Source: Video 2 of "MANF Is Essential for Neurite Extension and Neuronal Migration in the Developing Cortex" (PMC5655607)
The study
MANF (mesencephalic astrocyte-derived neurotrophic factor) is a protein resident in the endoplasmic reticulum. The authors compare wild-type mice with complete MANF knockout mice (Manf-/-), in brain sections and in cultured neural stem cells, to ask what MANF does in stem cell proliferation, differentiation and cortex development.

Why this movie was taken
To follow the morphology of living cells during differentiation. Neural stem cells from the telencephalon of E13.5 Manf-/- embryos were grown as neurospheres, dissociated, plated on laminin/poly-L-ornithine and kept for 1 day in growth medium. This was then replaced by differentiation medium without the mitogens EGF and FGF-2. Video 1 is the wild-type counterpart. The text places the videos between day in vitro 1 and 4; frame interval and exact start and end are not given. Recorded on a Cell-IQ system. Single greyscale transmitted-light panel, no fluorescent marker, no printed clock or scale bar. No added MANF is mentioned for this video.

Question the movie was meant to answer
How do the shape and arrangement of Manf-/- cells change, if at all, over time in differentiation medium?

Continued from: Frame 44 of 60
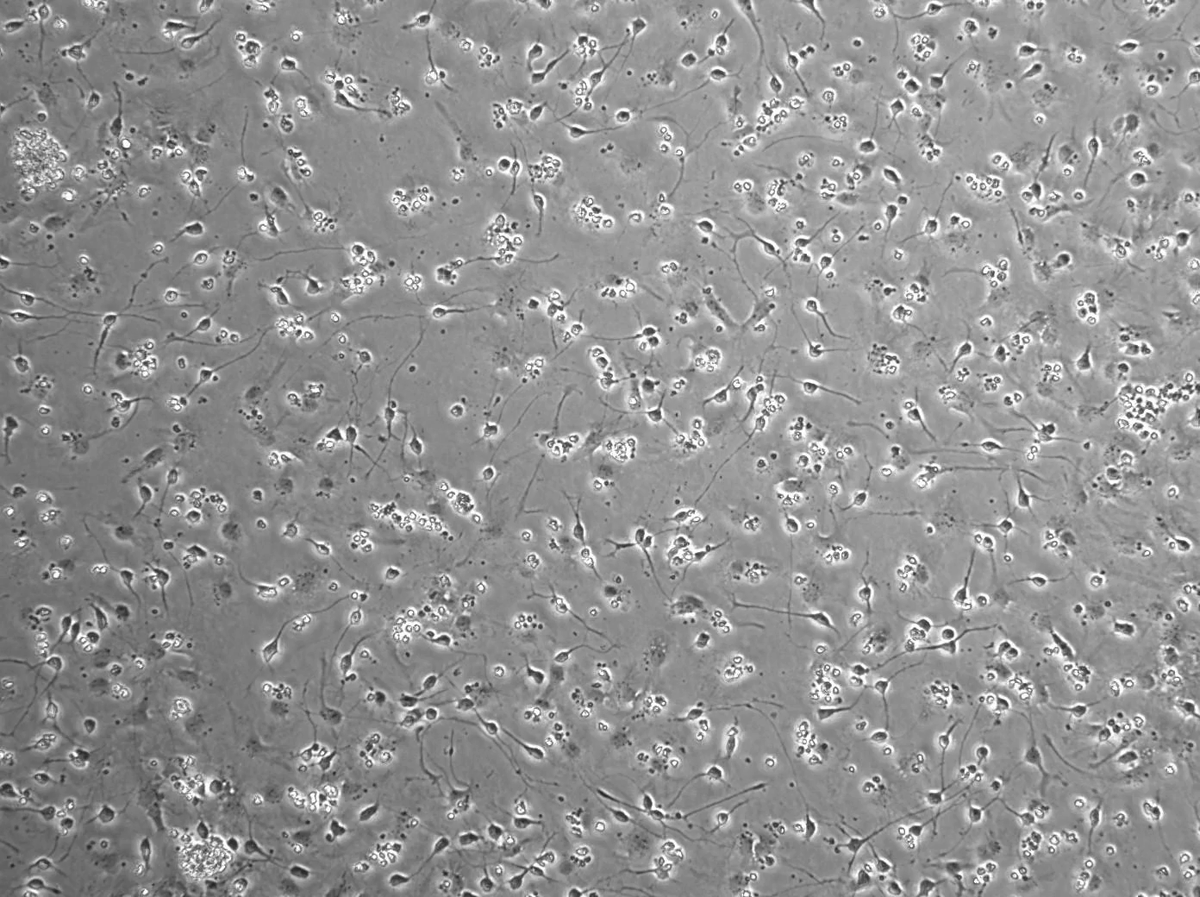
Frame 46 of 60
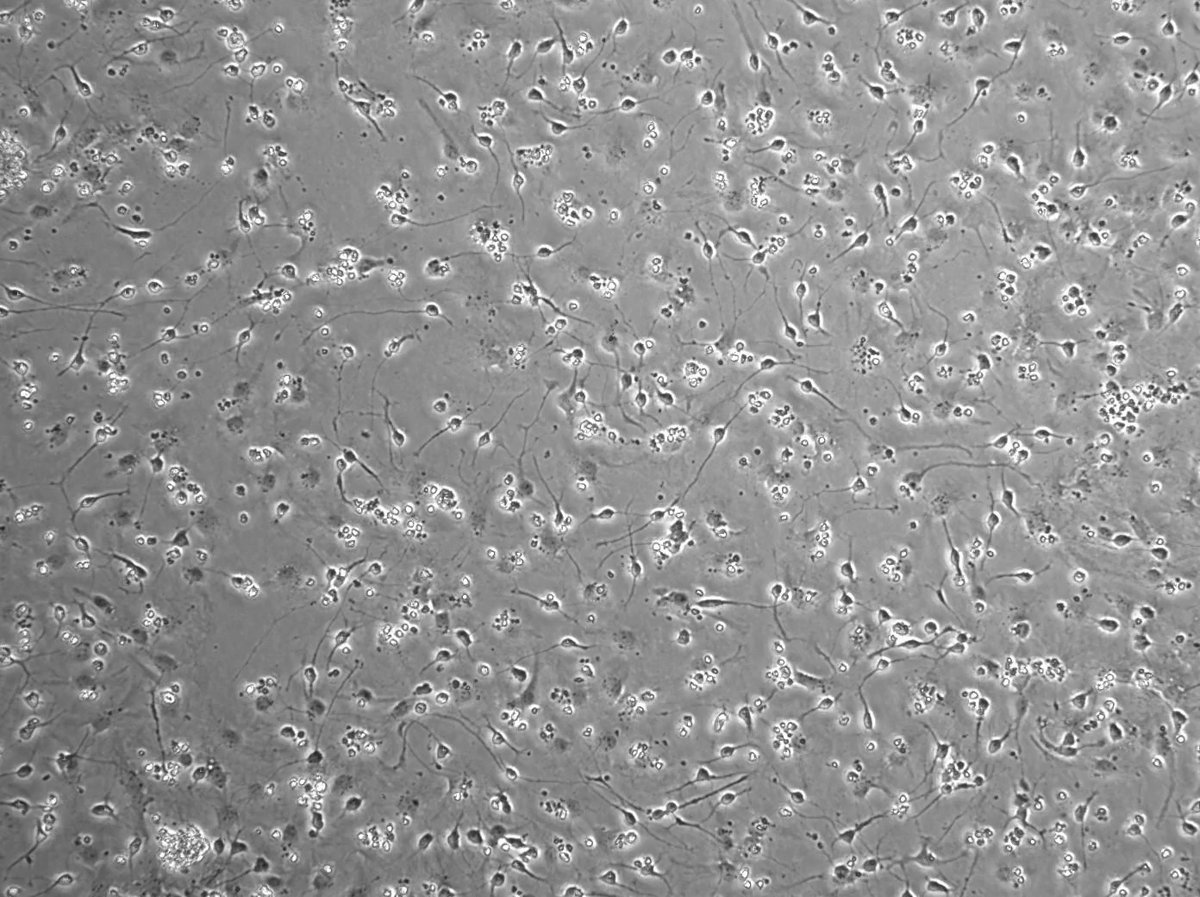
Manf-/- cells are still moving by shifting their bodies along processes already in place. Just above the blebbing cluster, a cell holds its position, then slides about one and a half to two body lengths down a long diagonal process. The far end stays near the cluster while a thin process stretches behind, the pause-then-jump pattern of nuclear translocation along an anchored leading process.

Below and right of the cluster, the spindle cell that had moved right goes on by another one and a half body lengths and then nearly stops. Its rear process now stretches back to the tip of a flat cell, and a short process points ahead. There is no sign that it turned back: the whole field shifted the other way by about one cell body, which must be allowed for.

The curved bundle in the lower centre still arches across its gap, with different bodies along it. The left sphere remnant moves outward further than the field does. Density and the mix of shapes have not clearly changed.

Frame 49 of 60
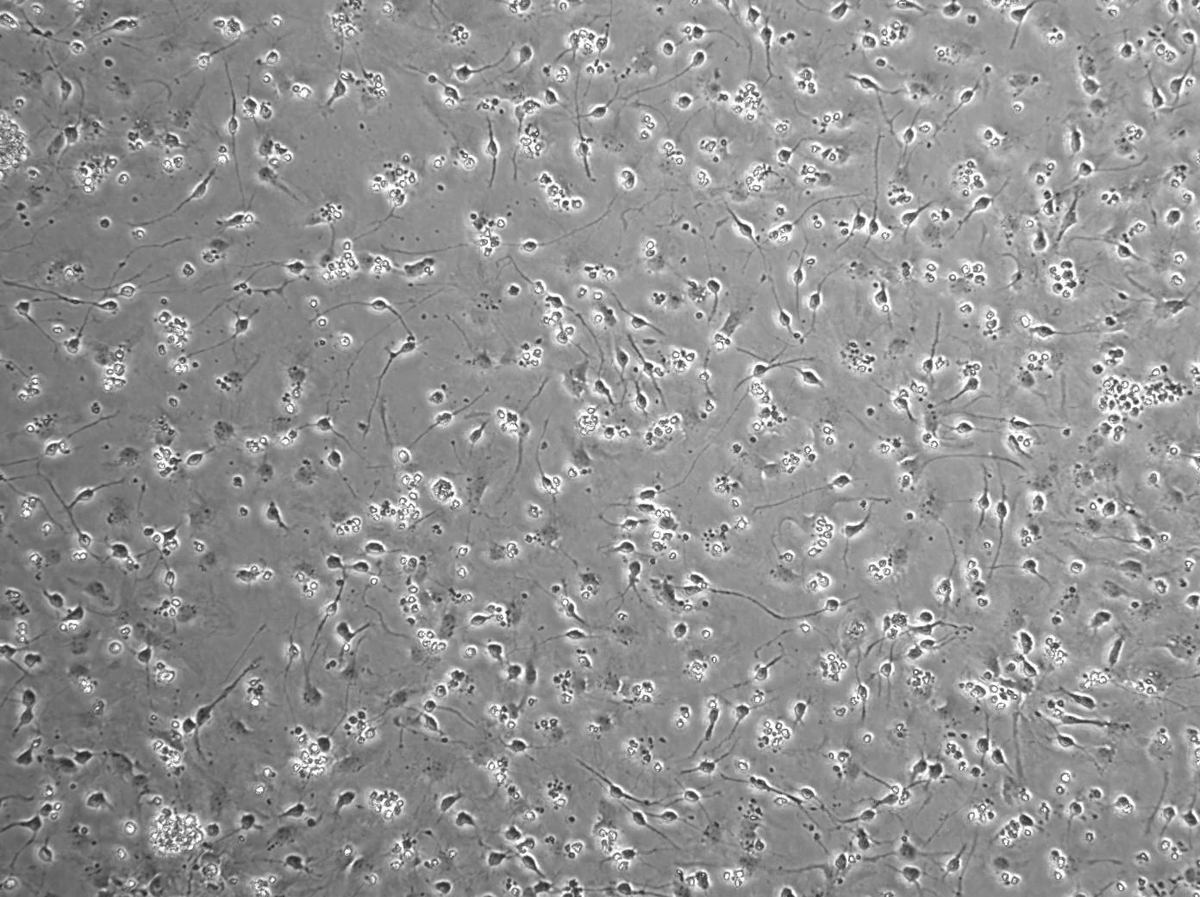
Manf-/- cells are both dismantling and building long processes. The curved bundle in the lower centre, which had lasted through more than twenty frames, loses the long span of its arch and by now survives only as short stubs and a few bodies. Its cells probably withdrew or moved off as mutual adhesion and laminin grip weakened, so even this track was temporary.

Next to the gap in the lower left, what looks like one cell first shortens and tilts, then sends a thick, rough-edged shaft about four body lengths diagonally into open laminin. Microtubules probably fill this shaft while actin-rich protrusions along it test the surface. A neighbour's body lies against its base, so two cells could contribute.

Above the blebbing cluster, several slender cells lie roughly parallel during this interval, with bodies low and long processes running upward, suggesting shared guidance by neighbours' processes or local laminin. The spindle cell beside the flat cell stays in place with its rear process still attached, while its forward process lengthens to the right. Bright sphere clusters persist, and density has not clearly changed.

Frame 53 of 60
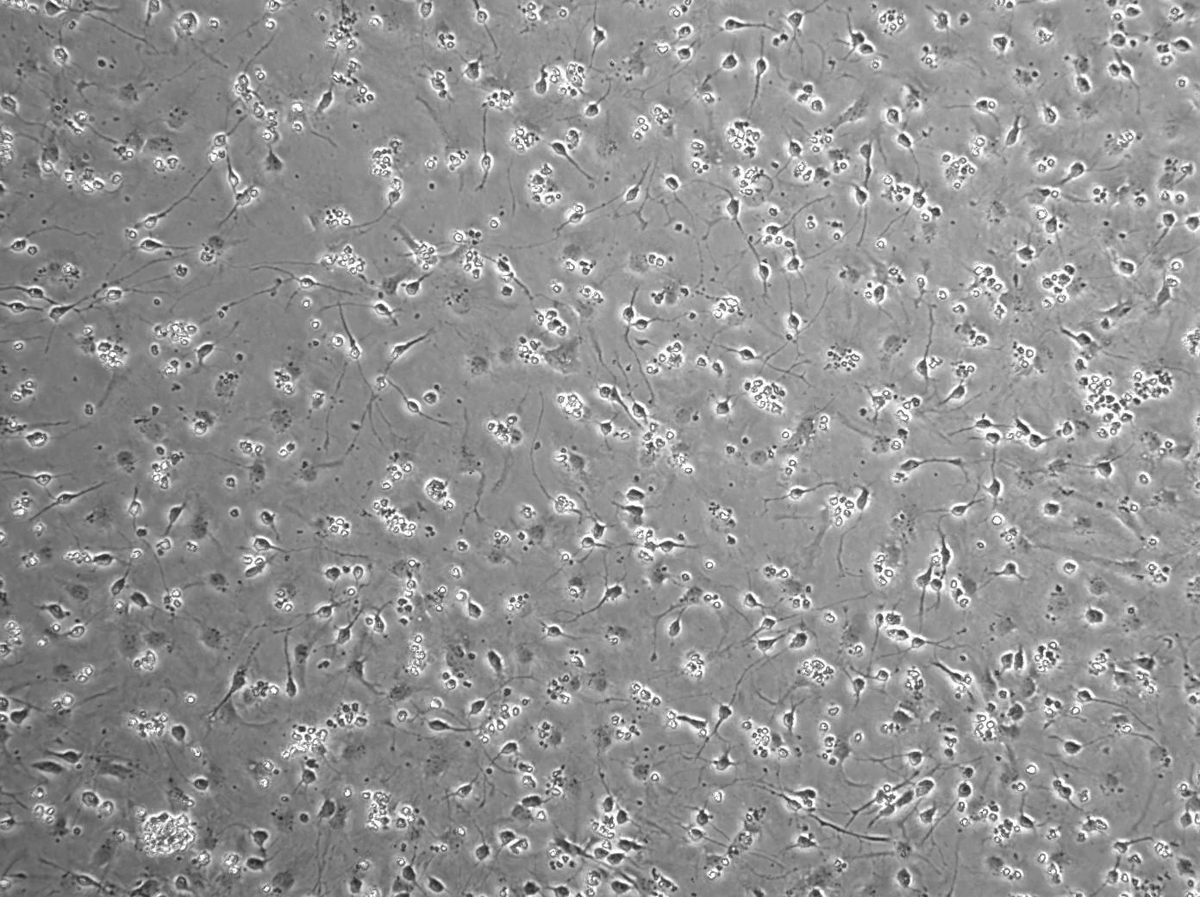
Manf-/- cells can move their bodies both ways along their own processes. Beside the lower-left gap, the cell that built the thick shaft carries its body up into it by three to four body lengths, drawing out a long rear process. It then drops about a third of the way back by the current frame; the shaft has thinned to a beaded thread, while short branched processes splay from the lower end. The neighbouring body stays behind throughout, so the shaft probably belonged to one cell. Just right of it, a slender cell slides down, pauses beneath a long upright process, then moves back up as that process shortens.

Such reversals fit competing pulls: actomyosin and microtubule motors move the nucleus toward whichever end grips laminin better. The beading probably marks withdrawal with local microtubule loss.

The parallel group above the blebbing cluster has partly dispersed, so any shared guidance was brief. Bright clusters persist, and density has not clearly changed.

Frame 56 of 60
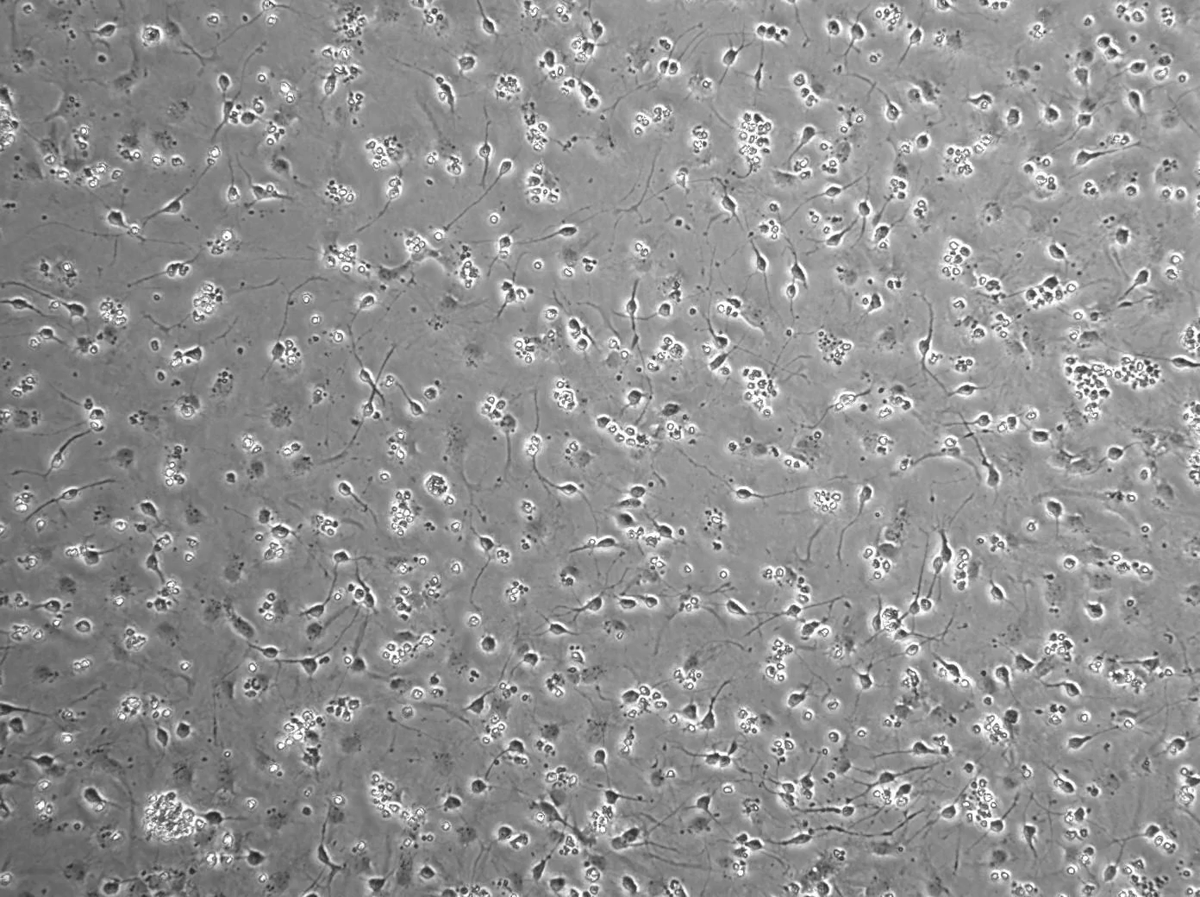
Manf-/- cells are gathering into a more closely linked group beside the lower-left gap, late in the recording. Several bodies that were spread among crossing processes first draw together at the upper end of a fan of processes. By the current frame they form part of a loop, with another row touching nearly end to end below. Migration along neighbours' processes plus cell-cell adhesion could produce this, but earlier strands dispersed, so it may not last.

Just above, one cell holds its position, then drops its body about two body lengths down a process already laid. A second appears to slide down its own process and then partly back up, still spanning much the same path between its two ends. This again fits anchored tips with the nucleus pulled alternately by motors and actomyosin, although crossing processes make identity uncertain.

Bright clusters persist and density has not clearly changed. Motility and process-building therefore continue without MANF; whether they are altered needs the wild type.

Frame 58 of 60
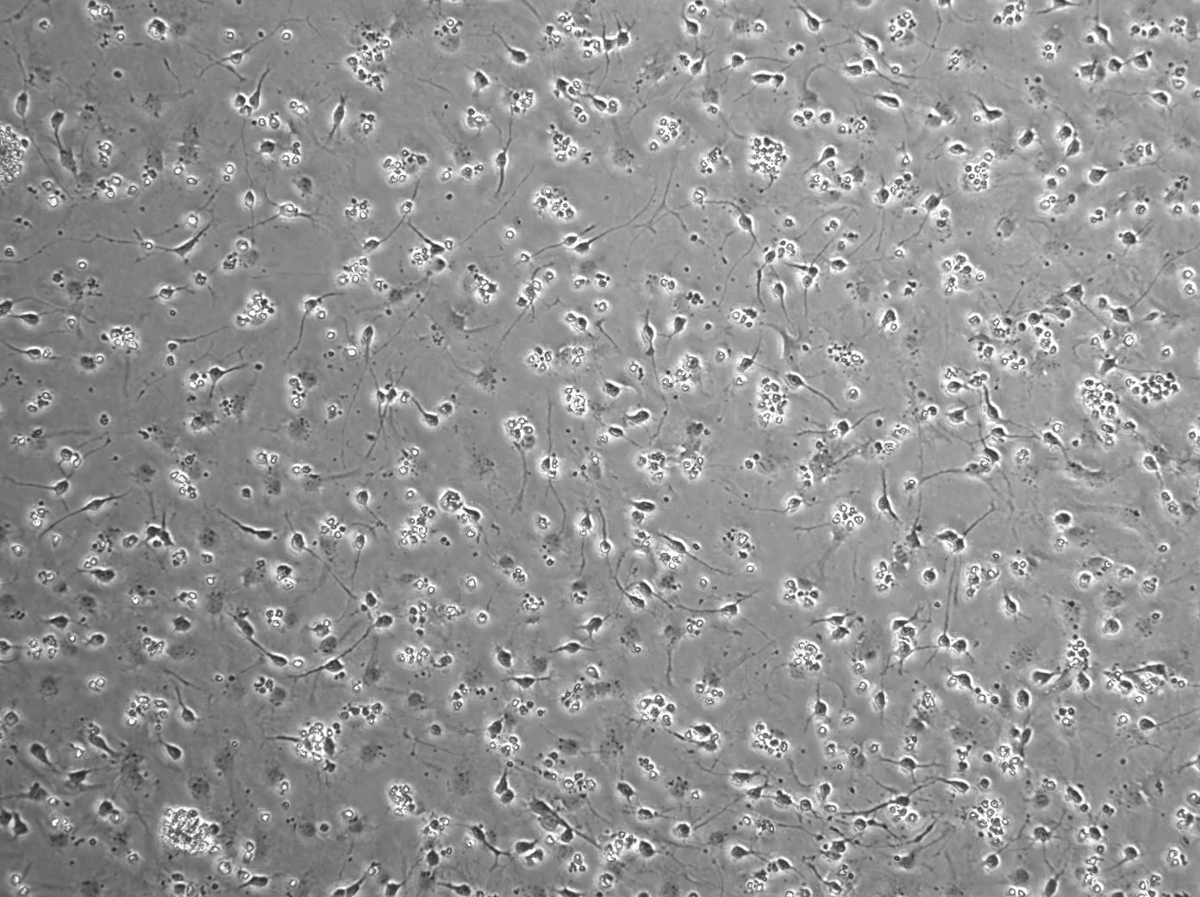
Manf-/- cells are still translocating along their own processes almost at the end of the recording. Left of centre, one cell begins beside a small bright cluster with a process reaching up and bending right. Its body then jumps several body lengths to that bend, far more than the slight drift of the whole field, and nearly stops there, trailing a process back toward its starting place. This fits nuclear movement in bursts along an anchored leading process, driven by motors and actomyosin. A broader cell to its lower left stays almost in place while its arms change direction, so process turnover does not require travel.

Of the group beside the lower-left gap, the loop persists but the fan above it has largely dispersed. Cell-cell adhesion or shared laminin tracks may hold the loop longer, but the culture still forms no lasting network. Bright clusters persist, and density has not clearly changed.

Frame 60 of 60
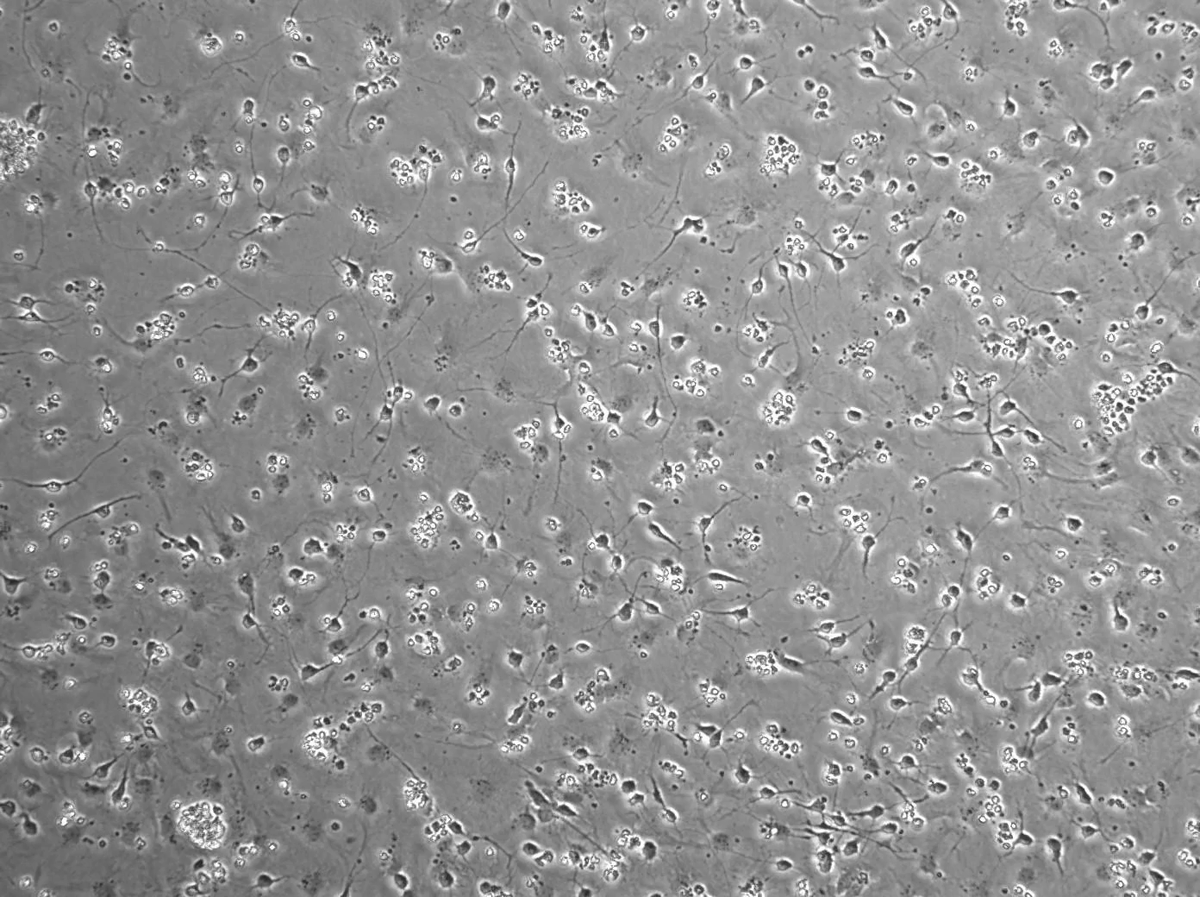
Manf-/- cells are still migrating and branching as the recording ends. Left of centre, an upright bipolar cell moves its body up its leading process by about two body lengths, mostly in the first step, leaving a thin rear process. By now the front forks into two arms. This resembles the branched leading processes of migrating cortical interneurons elsewhere (PMC7642122), in which actin-driven tips probe alternative routes, but identity needs markers.

To its left, a slender cell seems to become multipolar, then withdraw its arms and round up beside another round cell. Lost adhesion, preparation for division or early death could each explain this. The closely linked bodies nearby persist while surrounding processes rearrange.

The loop beside the lower-left gap has opened into separated cells, so adhesion did not hold it as I suggested.

Over the movie, cells lacking MANF polarised, migrated and branched. Phase-dark bodies fell to about a third of their starting number, mostly in the first half, while bright, probably dying clusters became commoner and no lasting network formed. The wild-type culture thinned and clustered in much the same way, so these changes do not by themselves show an effect of MANF loss.

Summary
Neural progenitors grip laminin through integrins, and actin and microtubules turn that grip into processes and movement; mitogen withdrawal normally favours differentiation. Only frame numbers are available as times.

At frame 1, most Manf-/- cells were compact, round or short spindles. By frame 9 a growing minority were elongated, and by frames 15-24 many carried long, thin, sometimes branched processes and touched neighbours.

From frames 19-21, and often after frame 32, bodies advanced along processes already laid down, resembling nuclear translocation in young neurons. Contacts kept turning over, but some tracks lasted: a curved bundle present by frame 22 still arched across its gap at frame 46 and was lost only by frame 49. A loop near the lower-left gap at frame 56 had opened by frame 60. Flat, broad cells also appeared, perhaps glial or progenitor-like.

Phase-dark bodies fell to about 40% of the starting count by frame 24 and about a third by frame 34, then levelled off, through death, clustering or flattening. Bright granular clusters, probably dying cells, became much commoner. Migration and branching continued to the end.

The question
The shape change is clear: compact cells at frame 1 give way to slender bipolar, branched and flat cells by frame 24, and these forms persist to frame 60. Arrangement changes from scattered single cells and loose groups to shifting contacts, temporary tracks and bright clusters, without a lasting network.

Video 1, the wild type, looks broadly similar. Its elongated share of phase-dark bodies rose from about 20% to 40% by frame 17, against 24% to 41% by frame 13 without MANF. Its compact bodies also fell to roughly 40%, and its bright clusters grew as well. Successive frames resembled each other less without MANF than in the wild type, so the mutant field is not visibly less mobile, though denser plating could contribute. These two single fields therefore show no obvious defect, but they cannot exclude a difference in process length, speed or survival, which needs tracked cells in replicate cultures. Fate is unmarked, the frame interval is unknown, and identity is often uncertain between frames.

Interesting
1. Some bodies move both ways along their own processes (clearest at frames 50-53, probable at frames 34-36). Polarity may stay undecided, with motors pulling the nucleus toward either end. Confidence is moderate because identities can be lost. Sparse nuclear and centrosome labels with faster imaging in both genotypes would test this.

2. Bright spheres accumulate into compact clusters, obvious by frame 24 and widespread at frame 60, in both genotypes. Mitogen withdrawal is a likely shared cause: reduced FGF-2/EGF increased death in adult olfactory-bulb stem cells, though embryonic ones were little affected (PMC3538603). Cultured cortical neurons without MANF are more vulnerable to added ER stress (PMC7053174), so a smaller extra loss remains possible. I am confident about the accumulation but less so about death. Live caspase and membrane-integrity dyes, ER-stress reporters and MANF re-expression would separate these causes.

3. Tracks can outlast the bodies on them: the curved bundle lasted more than twenty frames and a lower-left strand was traceable from frame 33 to 41, while bodies moved or changed within one or two. Adhesion along shared processes may set how long a track survives. Confidence in persistence is good, in the mechanism low. Blinded measurement of process lifetimes in both genotypes, plus surface integrin and cadherin labelling, would test it.

